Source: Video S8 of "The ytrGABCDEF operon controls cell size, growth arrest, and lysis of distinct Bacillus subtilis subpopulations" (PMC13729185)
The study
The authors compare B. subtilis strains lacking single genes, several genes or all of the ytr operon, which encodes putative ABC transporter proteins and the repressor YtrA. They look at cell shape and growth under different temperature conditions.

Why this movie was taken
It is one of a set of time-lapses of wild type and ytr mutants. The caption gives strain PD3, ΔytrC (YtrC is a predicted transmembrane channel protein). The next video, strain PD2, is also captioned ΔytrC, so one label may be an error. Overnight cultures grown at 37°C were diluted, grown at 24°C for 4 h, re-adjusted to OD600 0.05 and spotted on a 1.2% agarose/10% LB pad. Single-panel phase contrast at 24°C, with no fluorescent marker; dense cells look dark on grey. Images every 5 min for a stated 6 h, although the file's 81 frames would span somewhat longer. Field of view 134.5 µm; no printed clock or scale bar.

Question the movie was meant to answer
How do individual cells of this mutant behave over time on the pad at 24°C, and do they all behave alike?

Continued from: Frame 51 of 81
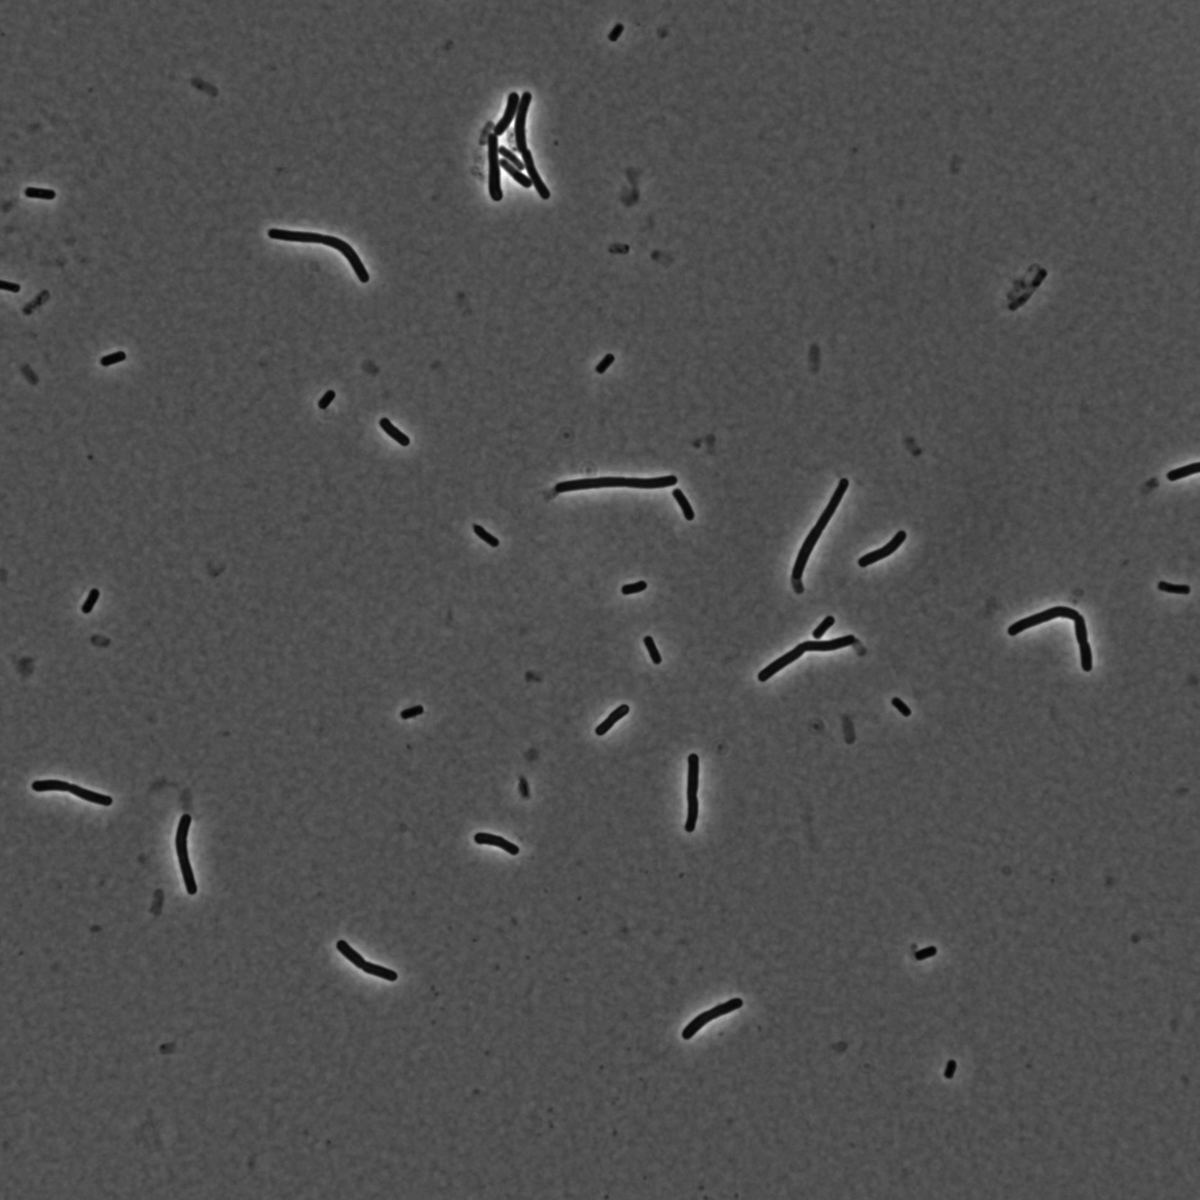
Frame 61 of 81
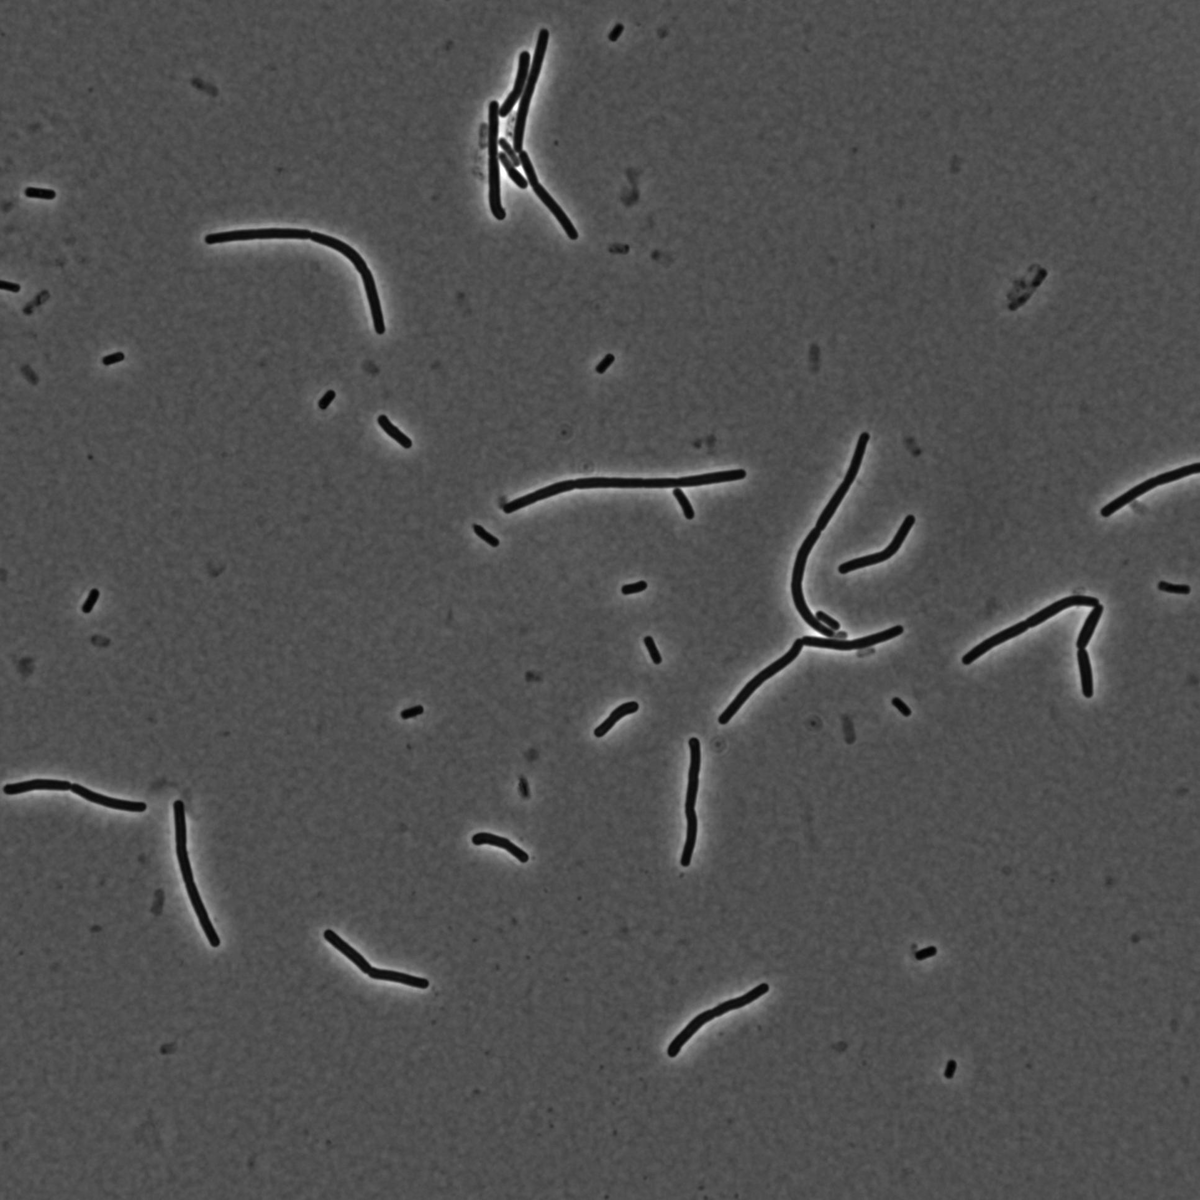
The growers are now extending nearly exponentially and are still accelerating slightly: the central rod and the longest curved chains double from about 13 to 26 µm in 50 minutes at even width. Doubling in step with length implies wall synthesis along the whole filament, not only at its tips.

Hidden division is also better supported. The right-hand curved filament folds sharply at new hinges, a rod notched earlier stays bent at mid-length, and a joint shows in the long cluster filament. These are probably septated daughters still tethered by uncut wall, so the growers look like chains with delayed separation; without a membrane stain, septa cannot be confirmed.

One grower slides past its ghost, which stays behind, so that dead joint has released; the central chain still pushes a shrunken remnant at its tip. The half-dead rod also carries its remnant and swivels a short neighbour aside.

One idle rod now fails in a different way. Alone and far from any grower, it had crept from about 2.6 to 3.0 µm over five hours; within the last five minutes it shrinks to about 2.5 µm and narrows slightly, yet stays dense. Its stretched wall has probably relaxed because turgor collapsed, while the proteins that give it contrast stay inside. Some medium rods elongate modestly, while many short rods remain dense and static.

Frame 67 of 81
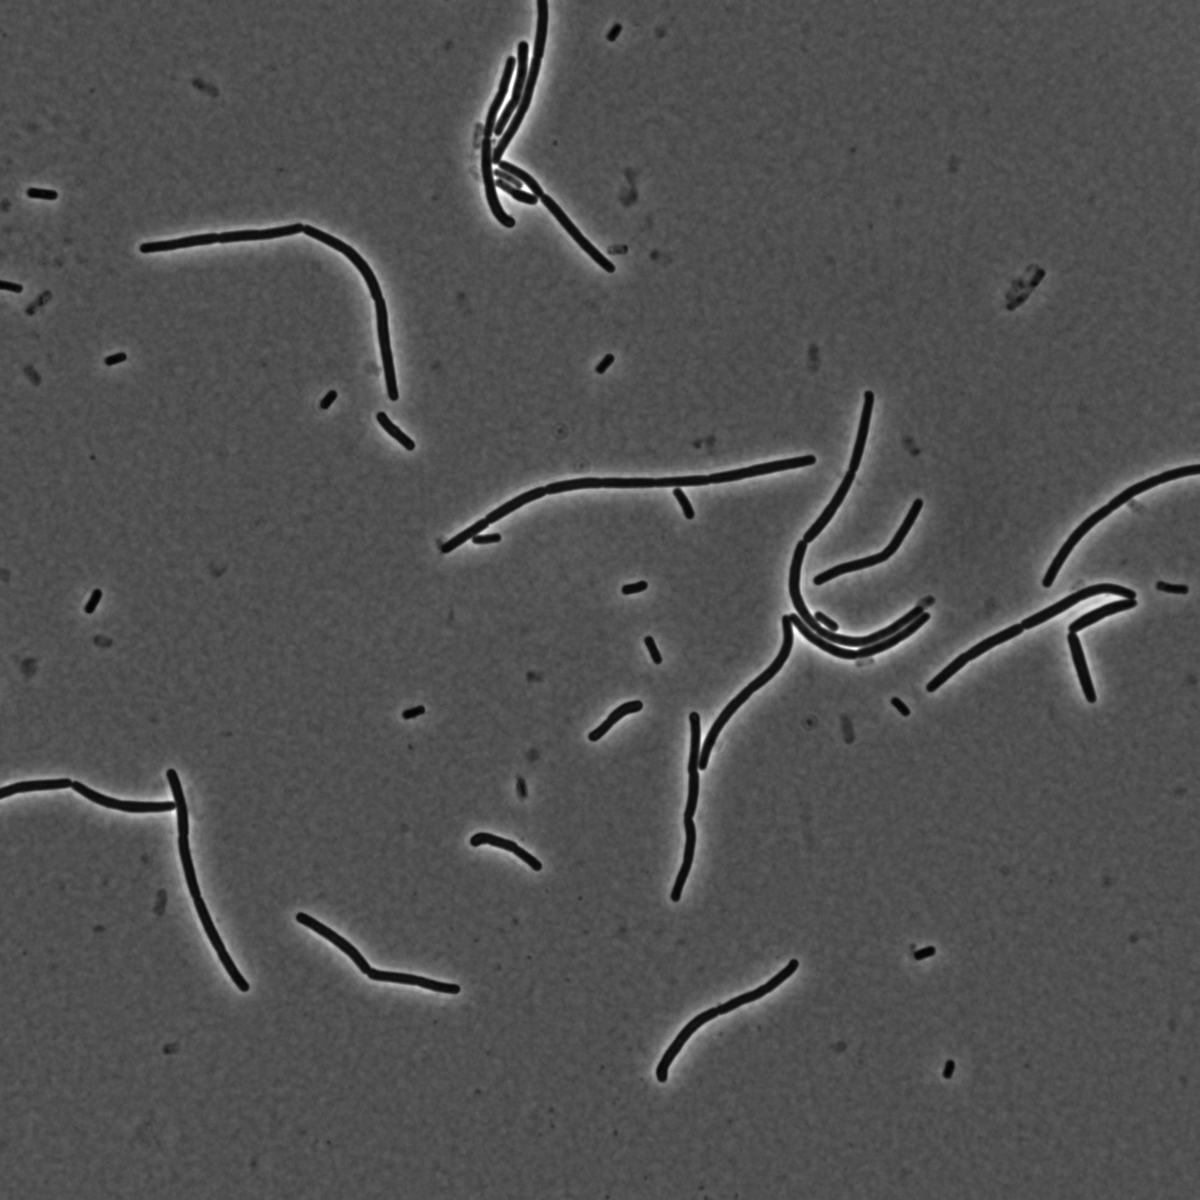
The growers have settled into nearly steady exponential extension. In 30 minutes the central rod lengthens from about 27 to 43 µm and the upper-left chain from 26 to 41 µm. Several shorter growers also lengthen about 1.5-fold, giving a doubling time of roughly 45–55 minutes. Their similar relative rates suggest they share one physiological state, with the ribosome build-up that drove the earlier acceleration probably almost complete.

Sealed daughters are increasingly evident. The right-hand chain folds into a hairpin at its sharp joint, where two rounded ends now lie side by side, still touching. Notches also divide the central and upper-left chains. Division probably continues while autolysins leave the daughters tethered, so growth between joints buckles the chain.

The half-dead rod bends around its neighbour with its dead remnant still at the tip, and the central rod turns a short static cell alongside itself. Medium rods extend more slowly, whereas many short ones stay dense but do not grow. No new lysis is clear, so the living population remains split mainly by growth.

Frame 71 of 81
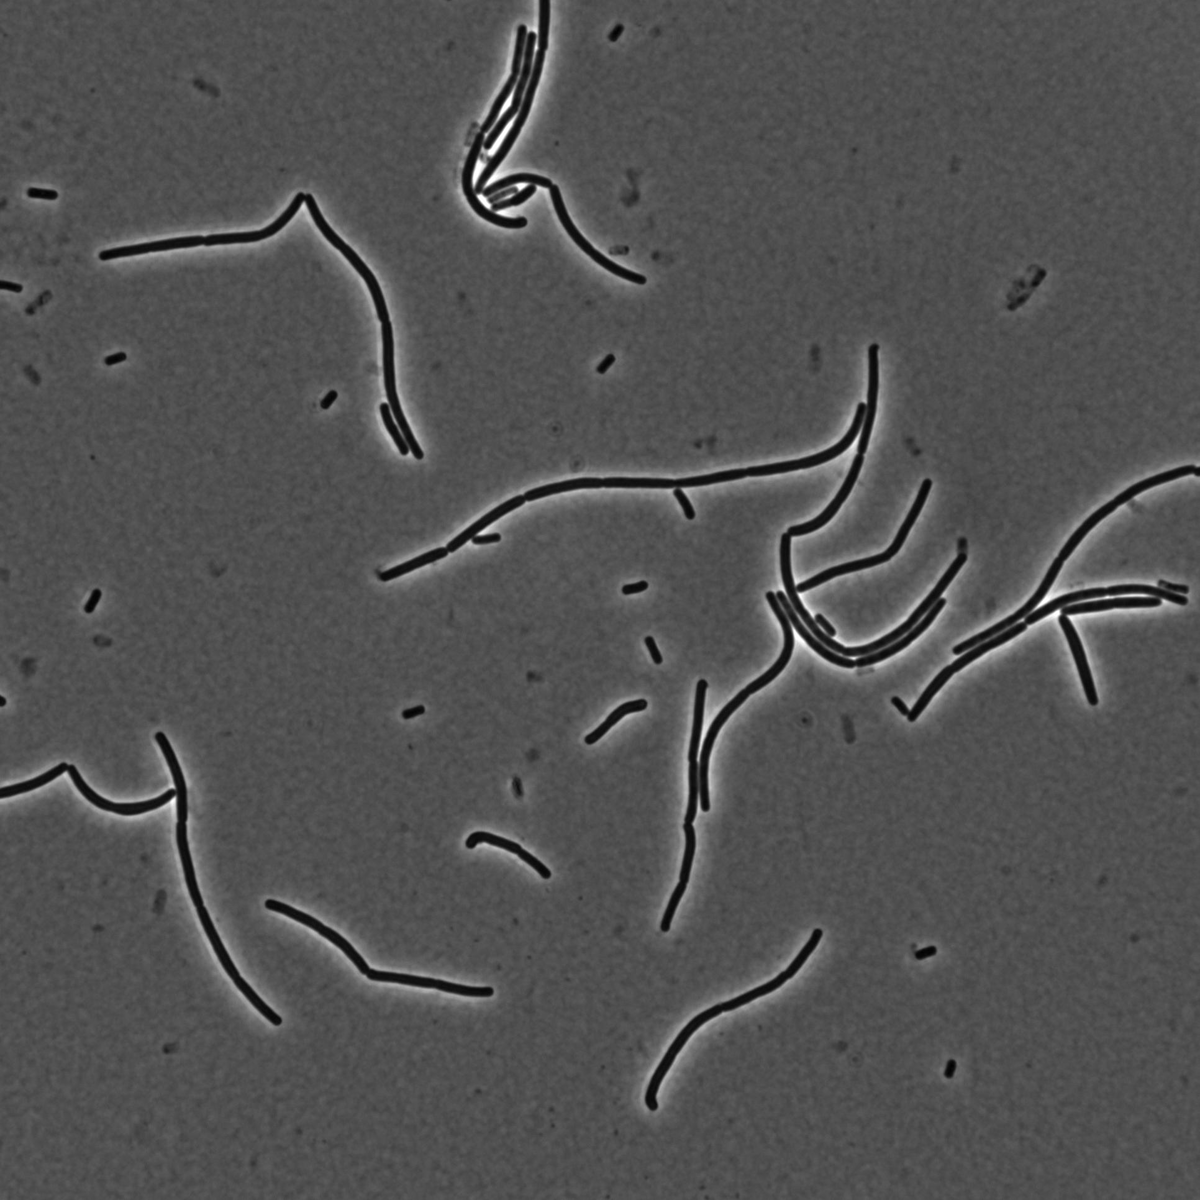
The growing chains keep extending exponentially, and at least one has now finished separating. The upper-left chain lengthens about 1.35-fold in 20 minutes to roughly 55 µm, the central chain reaches a similar size, and the two lower chains match that ratio. This gives a doubling time of about 45 minutes, if frames really are 5 minutes apart, with no sign yet of nutrient limitation.

In the right-hand hairpin, the two touching ends slide progressively out of register until they are about 3 µm apart. Autolysins have therefore probably cut the last shared wall, which strongly supports a completed septum there. The hairpin's other joint still holds.

The hairpin's leading end also runs into an idle rod that had stayed dense for over five hours. Within about ten minutes of contact that rod turns hollow at the near end and then patchy along its length, so its envelope has failed. Being pushed may have triggered this, but the timing could be chance.

Elsewhere growth forces chains to buckle. The upper-left bend sharpens into a peak, and the left-edge chain arches at its hinge while its tip presses against a neighbour. The central chain's tip meets a curved one, then turns and grows alongside it. The half-dead rod still carries its remnant. Medium rods gain only about 20%, and most short ones remain dense but static.

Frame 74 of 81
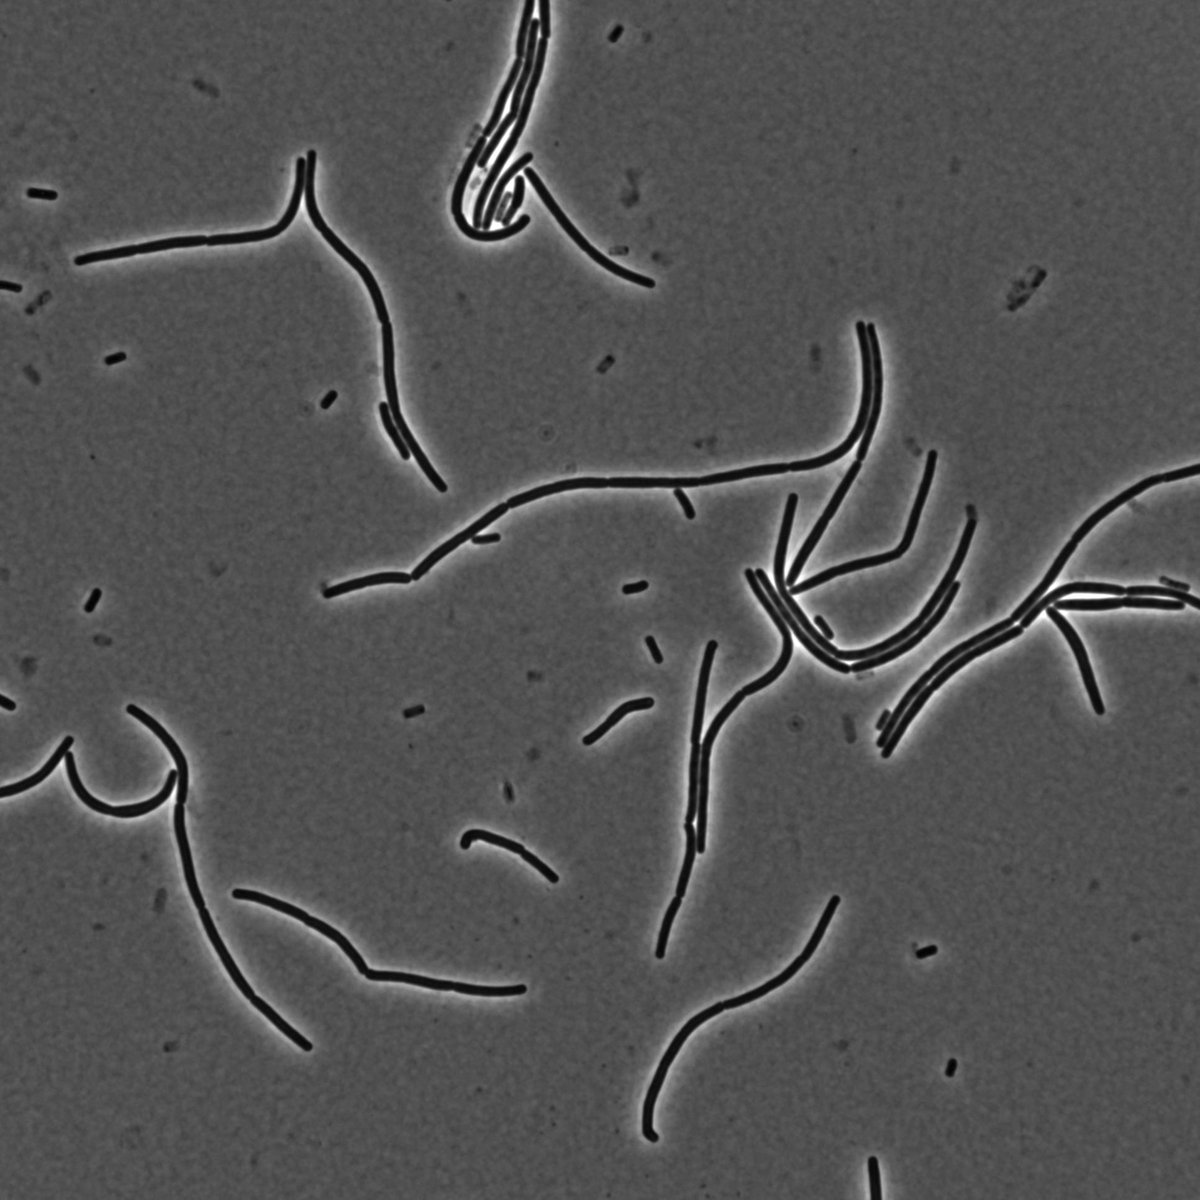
Separation is now spreading. In the tall chain right of centre, the sharp elbow opens within about five minutes, and its two rounded ends then slide apart until they lie about 10 µm out of register. Autolysins have probably cut the last wall at a finished septum, and growth on both sides drives the ends past each other. The left-edge arch also parts at its peak. The upper-left peak has folded, so its two ends lie side by side, slightly offset; whether a tether remains is unclear. At the released hairpin, one end grows on along its neighbour.

The long chains still extend about 1.27-fold in 15 minutes, a doubling time near 43 minutes, while medium rods gain only about 10–15%.

Death continues among idle cells. A static rod, dense for hours in the open above the central chain, pales abruptly midway through the interval, within about five minutes, implying sudden envelope failure. A second lone short rod, left of centre, starts to pale in the last five minutes. Both stand clear of any chain, so crowding cannot explain them, and some idle cells were evidently not stably dormant. Another rod, swept aside by advancing chain tips, also looks greyer, but the bright halo of adjacent chains can lighten an intact rod in the same way.

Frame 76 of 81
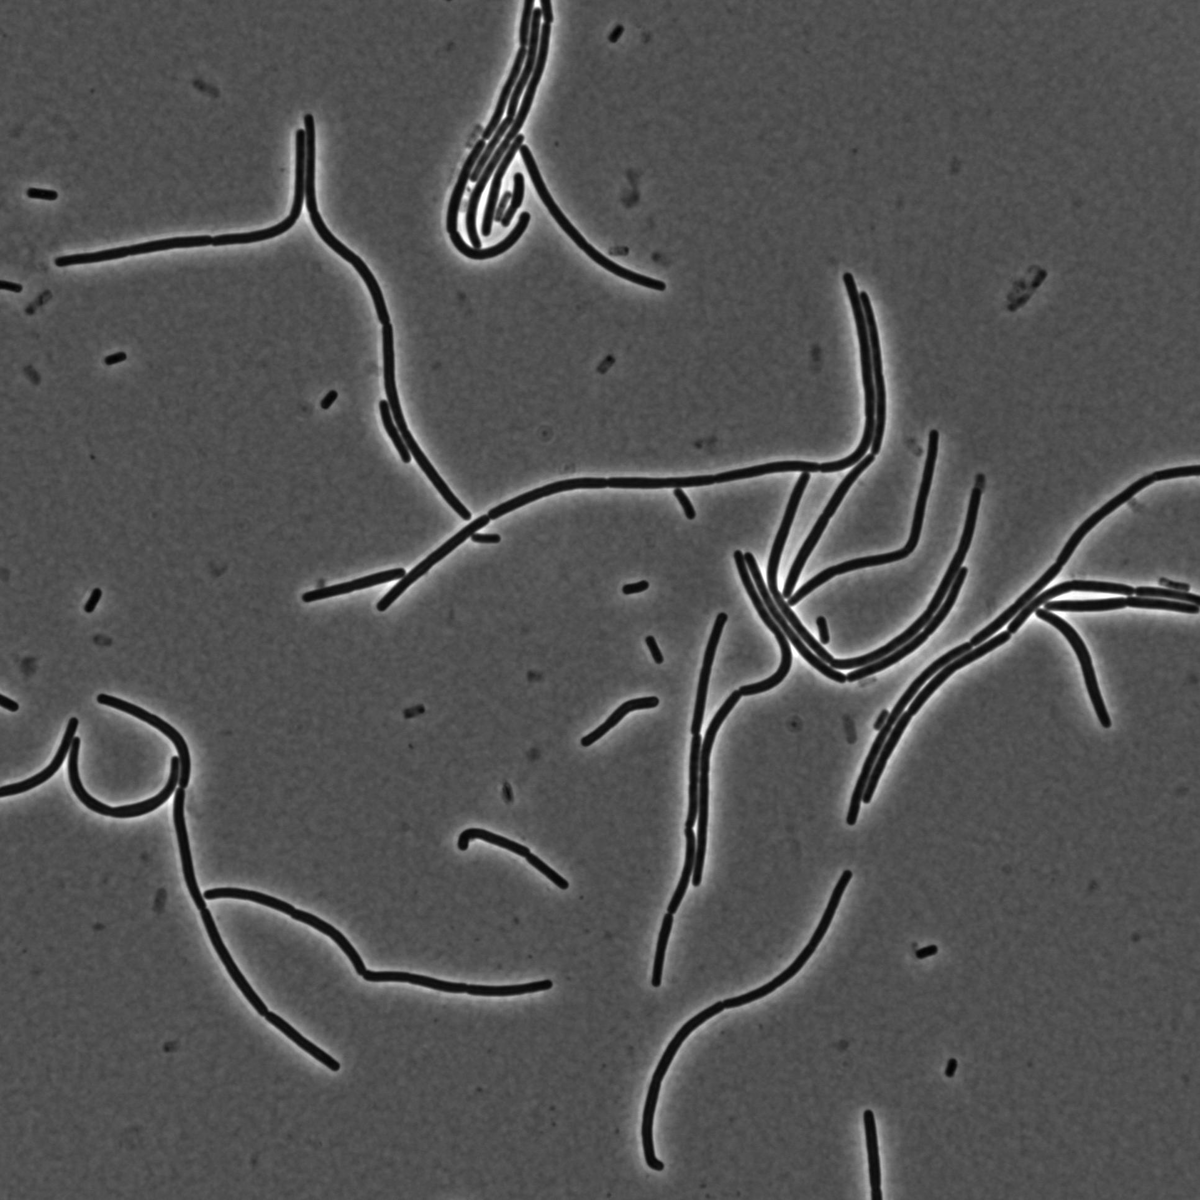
Chains keep breaking up at their joints while growth continues. The central chain's left-hand elbow sharpens first, then opens within the last five minutes, leaving two rounded ends about 4 µm out of register. Autolysins have probably weakened the wall at this septum, and continued growth then buckled and parted it. The upper-left chain's tip reaches the central chain in the same five minutes, so its push could have contributed, but the order is unresolved. At the upper-left peak the paired ends lengthen and slip further out of register, making a remaining tether less likely. The central chain's far tip also slides past the small remnant it had pushed since the start, so that old dead joint has finally let go.

Free chains still extend nearly 1.2-fold in ten minutes, a doubling time of about 40–45 minutes, so separation does not reflect slowing growth.

The short isolated rod left of centre, already fading, finishes losing density and becomes a pale, patchy ghost. The idle rod pushed by advancing chain tips still looks grey, but it lies in the bright halo of the chains, so lysis is unproven. Other short rods stay dense and static. Late death remains scattered among non-growers, with no grower visibly lysing.

